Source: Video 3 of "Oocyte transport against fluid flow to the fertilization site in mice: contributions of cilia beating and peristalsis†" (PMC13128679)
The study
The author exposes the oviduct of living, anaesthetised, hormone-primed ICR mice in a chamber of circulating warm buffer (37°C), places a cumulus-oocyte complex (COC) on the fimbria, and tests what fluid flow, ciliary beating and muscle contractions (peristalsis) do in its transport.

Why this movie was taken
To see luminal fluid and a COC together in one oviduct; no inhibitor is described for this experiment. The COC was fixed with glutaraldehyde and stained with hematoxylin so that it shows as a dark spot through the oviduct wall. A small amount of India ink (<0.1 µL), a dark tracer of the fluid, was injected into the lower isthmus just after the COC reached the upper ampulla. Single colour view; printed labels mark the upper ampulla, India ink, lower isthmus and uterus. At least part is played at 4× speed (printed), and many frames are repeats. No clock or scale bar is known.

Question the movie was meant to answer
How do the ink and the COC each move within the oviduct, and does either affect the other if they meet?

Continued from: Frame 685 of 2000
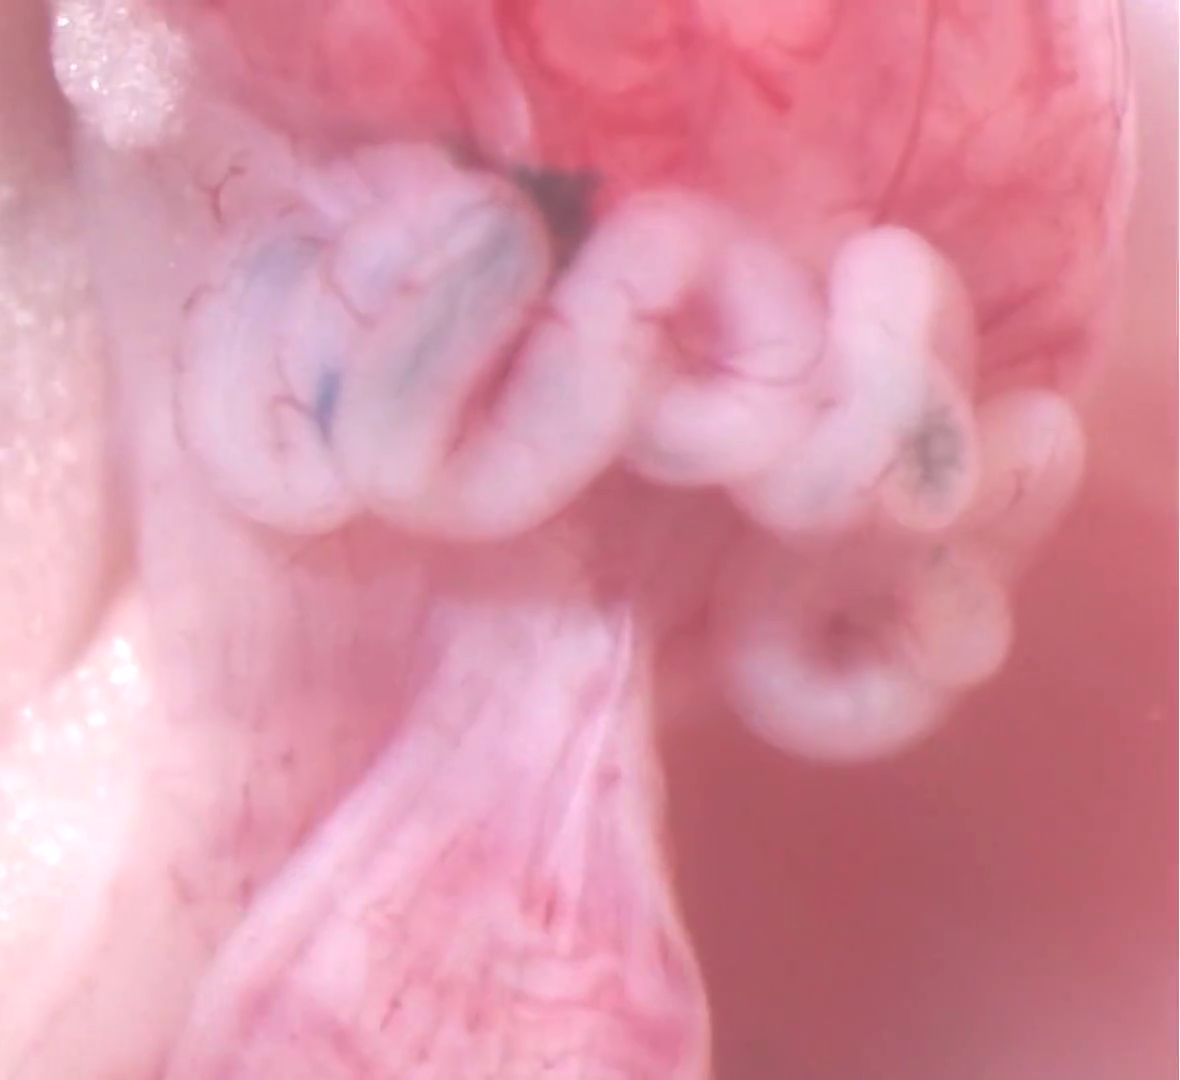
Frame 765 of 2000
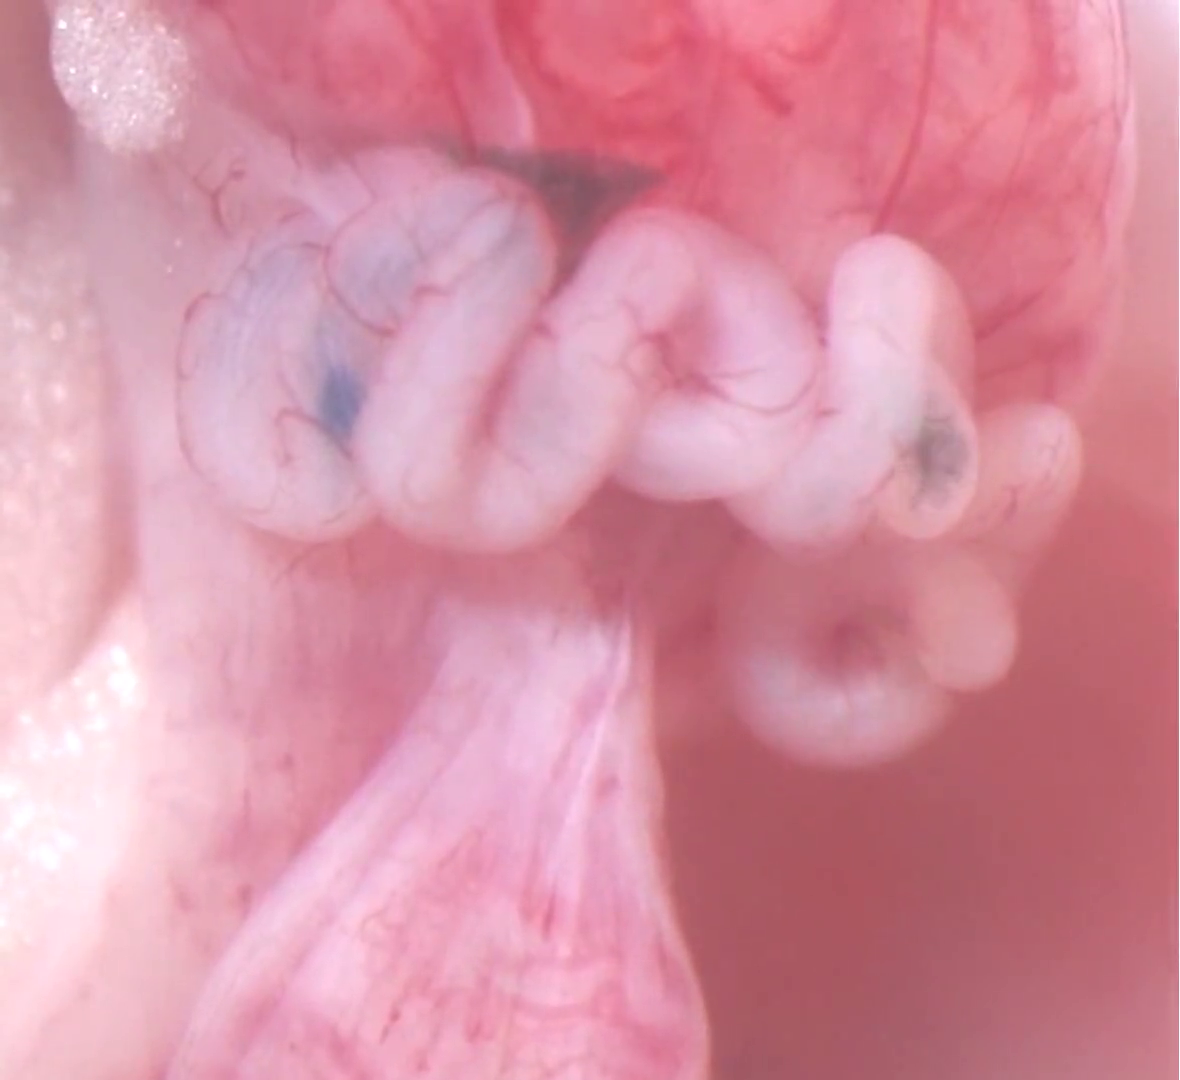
The ampulla has finished pushing the second portion out of the ovarian-side limb, and the COC again stays put. Early in the interval the limb clears, leaving grey ink in the turn beyond it. Faint lengthwise streaks there and in the outermost coil, with a thin haze on both sides of the COC, suggest dilute fluid spreading between mucosal folds and past the complex, though some could remain from the first portion. The COC keeps its place beside its surface vessel and looks broader, probably because the emptied limb no longer covers it. This fits cumulus adhesion to the folds.

The ink beside the ovary spreads along the ovary–oviduct boundary in a widening wedge, strengthening the case that fluid is leaving the infundibulum, probably into the bursal space.

The central loop shows a thin, faint crescent at first, which soon goes, perhaps a weak third portion too dilute to follow onward. The isthmic rounded bend then empties midway and refills while the loop stays pale. That later contraction sends no visible ink ovaryward, and probably shuttles it locally between isthmic coils.

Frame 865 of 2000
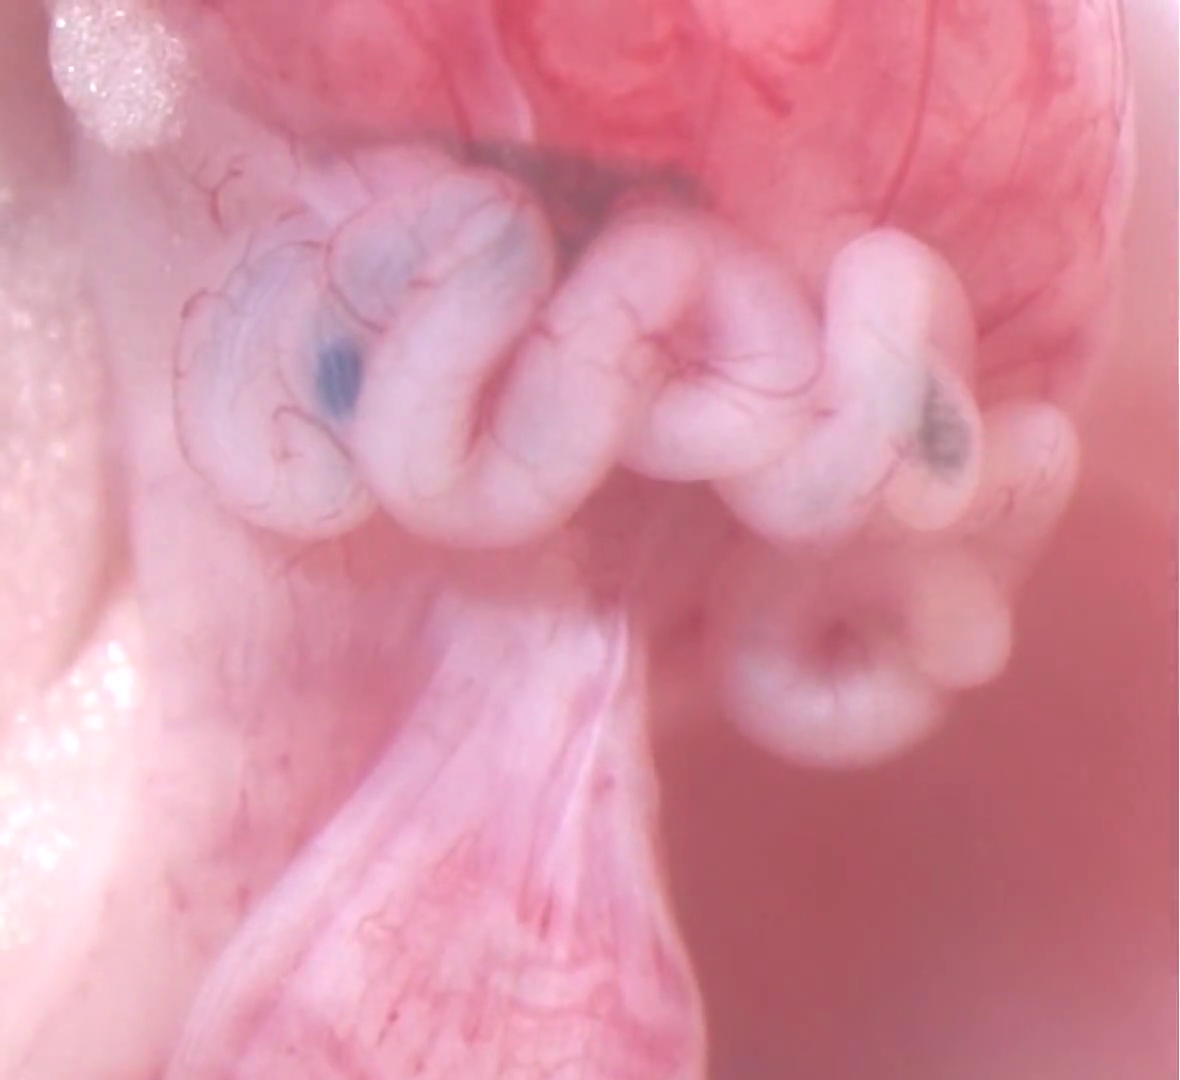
The isthmus is still contracting, but it now mostly moves the same fluid to and fro. The ink in its rounded bend shifts lower, shrinks to a faint trace and disappears, then returns along the border with the upright coil and darkens quickly. While the bend is empty, only a faint grey spot shows near the top of the upright coil, too weak to account for all the lost ink, so most is probably hidden in a deeper segment. The central loop stays pale, so this is a second contraction cycle without visible delivery ovaryward. Squeezing and relaxing of neighbouring circular muscle, without a wave spreading onward, would explain it.

With no new bolus, the ampullary bend pales further and faint lengthwise streaks persist in the outer coils. The COC begins to creep toward the uterus: it lies about a quarter of its own length nearer the turn than before, away from the vessel behind it and closer to the vessel ahead. Deformation alone would not readily produce both changes, and cilia pulling on the cumulus are the likeliest driver. Beside the ovary, ink creeps further along the boundary and looks less dense, consistent with spreading in the probable bursal space.

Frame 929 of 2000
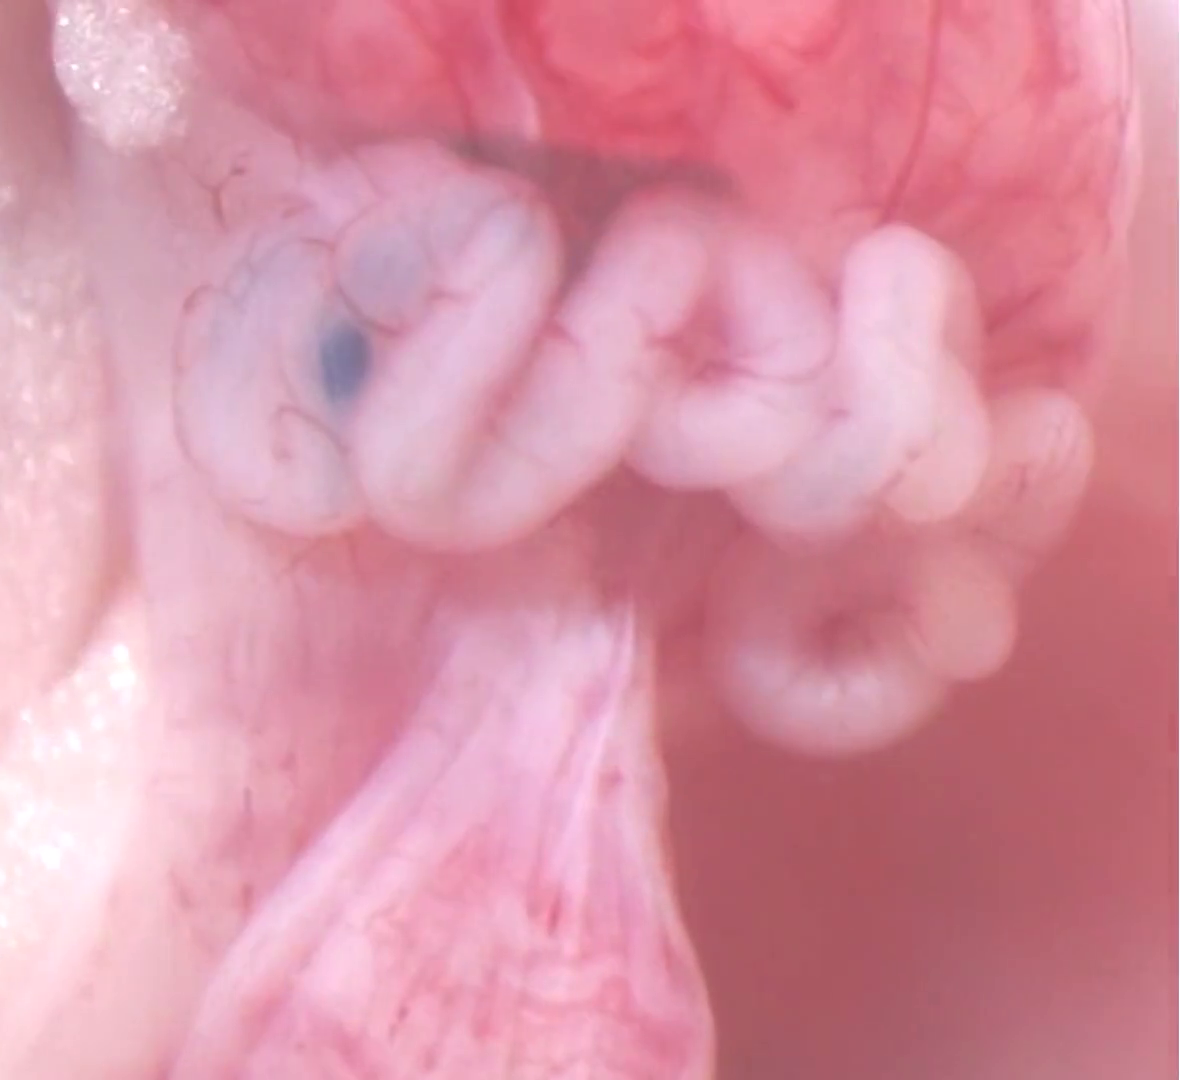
The isthmus completes another local contraction cycle without sending visible ink ovaryward. Its rounded bend first fills from the border with the upright coil into the star-shaped pattern of fluid between mucosal folds, holds that fill for about half the interval, then empties quickly. The central loop stays pale and the upright coil shows at most a faint grey tint, so most of the lost ink is probably in a deeper or more uterine segment. The two early deliveries now look like the exception, and shuttling the recent norm.

The ampullary limb beside the COC slims early and loses much of its residual grey, probably because circular muscle squeezes dilute fluid onward; muscle there can evidently contract without a fresh ink bolus.

The COC is not driven ovaryward by this squeezing. Measured from surface vessels behind and ahead, it creeps another quarter or so of its length toward the uterus. Lengthwise stripes across it suggest that it sits among longitudinal mucosal folds, where cilia could both grip and slowly pull the cumulus; their late loss coincides with whole-tissue movement, probably breathing, and blur. Ink beside the ovary thins and extends slightly, consistent with dispersal.

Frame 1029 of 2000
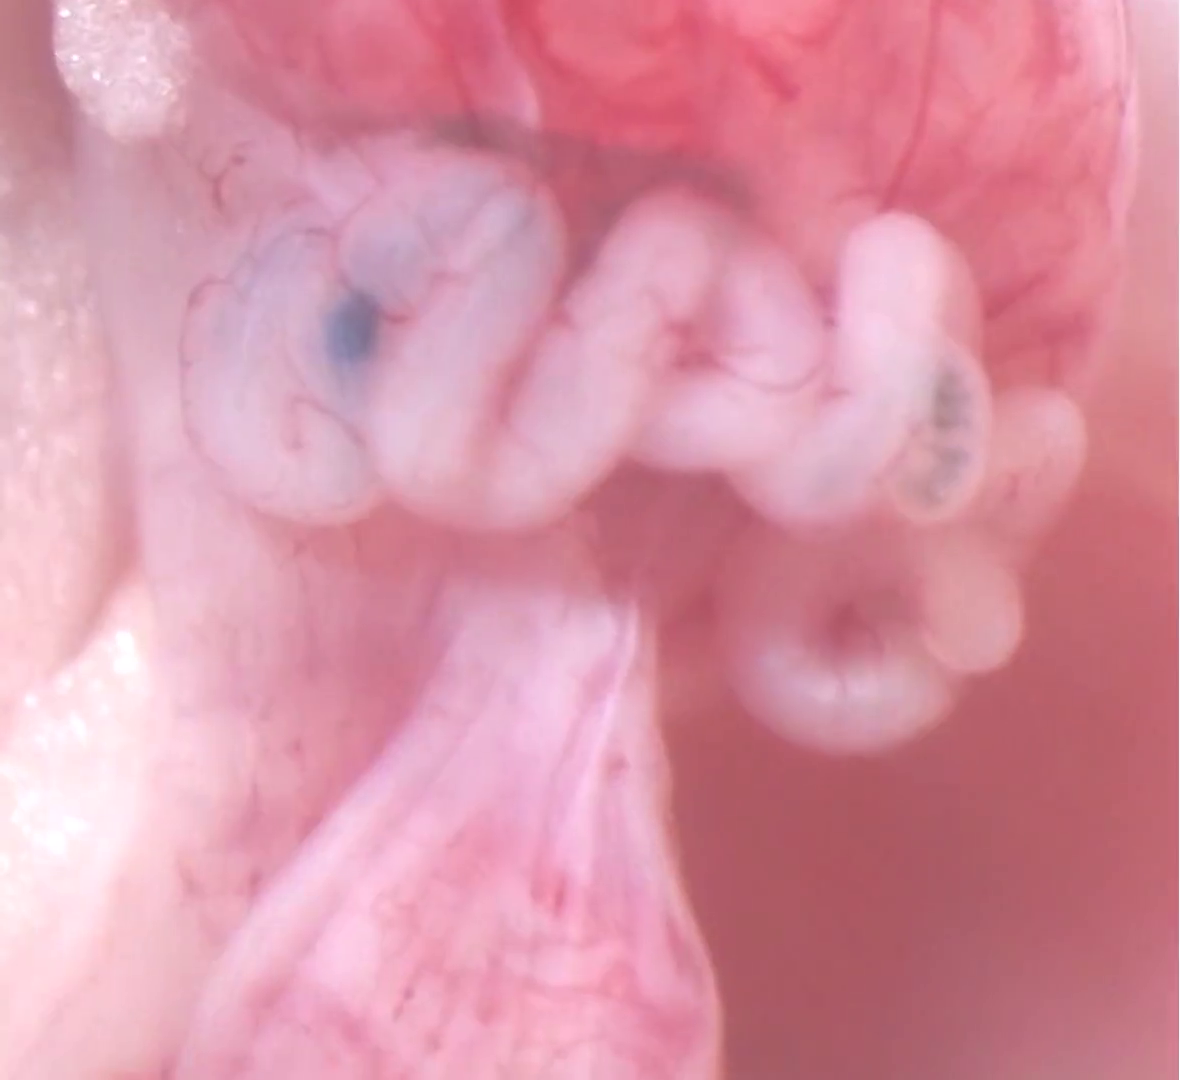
The isthmus goes on shuttling its remaining fluid locally and delivers none toward the ovary. Its rounded bend refills to the star-shaped pattern of ink between mucosal folds, empties rapidly to a faint streak, then refills from the border with the upright coil, with ink spreading along the clefts. The central loop stays pale, and the ring-shaped coil nearer the uterus shows no clear ink pulse. Circular muscle is therefore still squeezing and relaxing, but the contraction either fails to spread onward or finds little ink to carry, perhaps because ink-free fluid now fills the coils beyond.

The COC remains in its ampullary coil. Late on, it lies slightly nearer the turn leading back toward the uterus, without an ink bolus arriving. This could be a small advance in the cilia's usual direction, but the limb beside it broadens and the tissue shifts at the same time, so deformation could explain it. The ink beside the ovary stays thin and spreads slightly along the boundary.

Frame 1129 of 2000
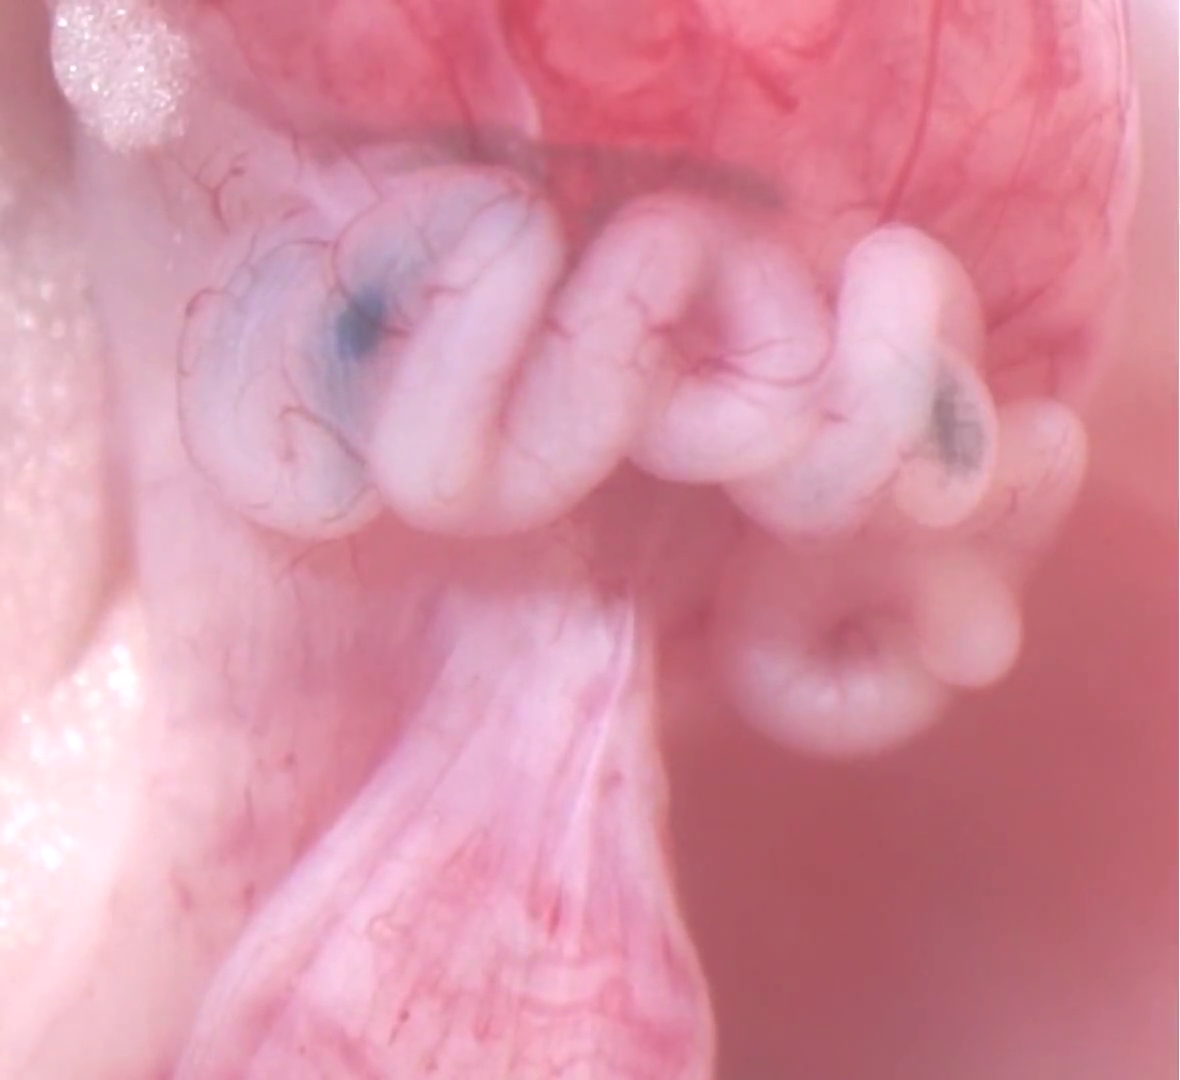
The ampulla contracts again, washing leftover dilute ink past the COC. Late in the interval the limb on its uterine side slims and pales, while lengthwise grey streaks darken around the COC and further along its coil toward the ovary. Circular muscle in the limb has probably squeezed this residue round the turn and between the mucosal folds. No fresh isthmic bolus preceded it, so ampullary pumping does not need one.

The COC moves the other way. Relative to vessels on both sides of it, it ends roughly a third of its length nearer the turn toward the uterus, while the fluid goes ovaryward. The slimmer limb also uncovers more of the COC, but would not shift its far edge from the vessel behind. Adhesion to ciliated folds would resist the flow, and ciliary traction on the cumulus is now the more likely source of the advance.

In the isthmus, the rounded bend drains downward, stays nearly clear for about half the cycle, then refills from the upright coil's border. The central loop remains without a clear bolus, so shuttling continues. The ink beside the ovary changes little.

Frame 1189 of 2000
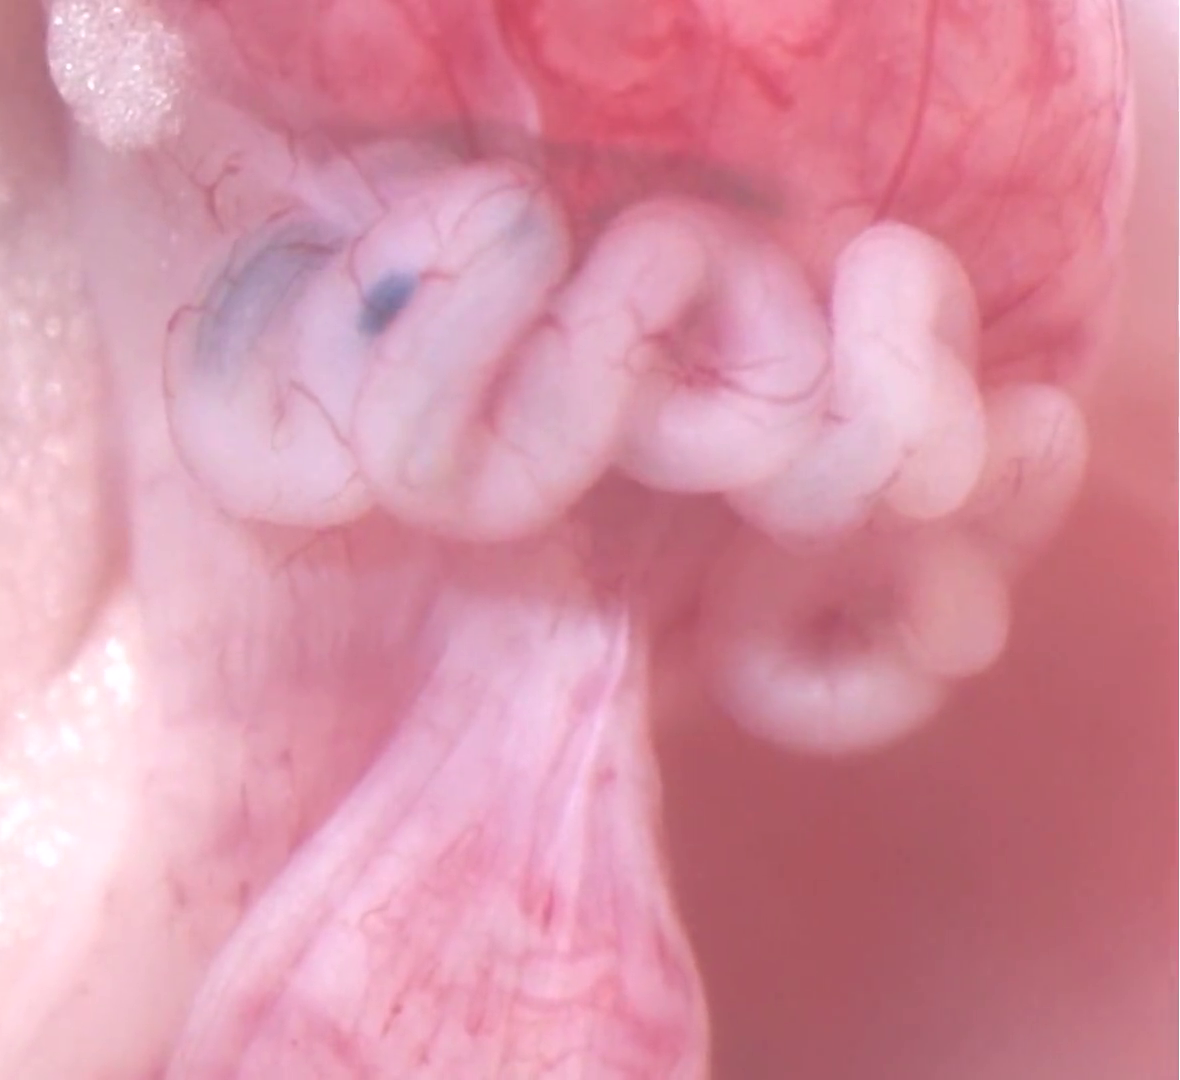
The ampulla finishes washing the dilute residue past the COC. Ink around the complex clears within about the first half of the interval, while lengthwise streaks darken in the outermost coil; that coil's lower part then pales, leaving ink toward its ovarian end. This matches the earlier ovaryward transfers and fits circular-muscle contraction passing along the COC's own coil.

The COC does not go with this fluid. It emerges as a sharply outlined oval that has advanced toward the uterus and begun to turn into the bend, passing under the curved vessel that had lain ahead of it. The coil deforms strongly as it contracts, so the exact distance is uncertain, but the direction agrees with the earlier creep. Fluid and egg therefore move opposite ways during one contraction. Ciliary traction is the likeliest driver; a contraction that reshapes the folds might also help the COC shift.

The limb on its uterine side broadens and gains faint grey near the turn and lower down, probably relaxing and refilling with residue from the ampullary bend, though slight backflow over the turn is possible.

In the isthmus, the rounded bend's ink fades, returns lower as a star, then disappears; the central loop receives no clear bolus.

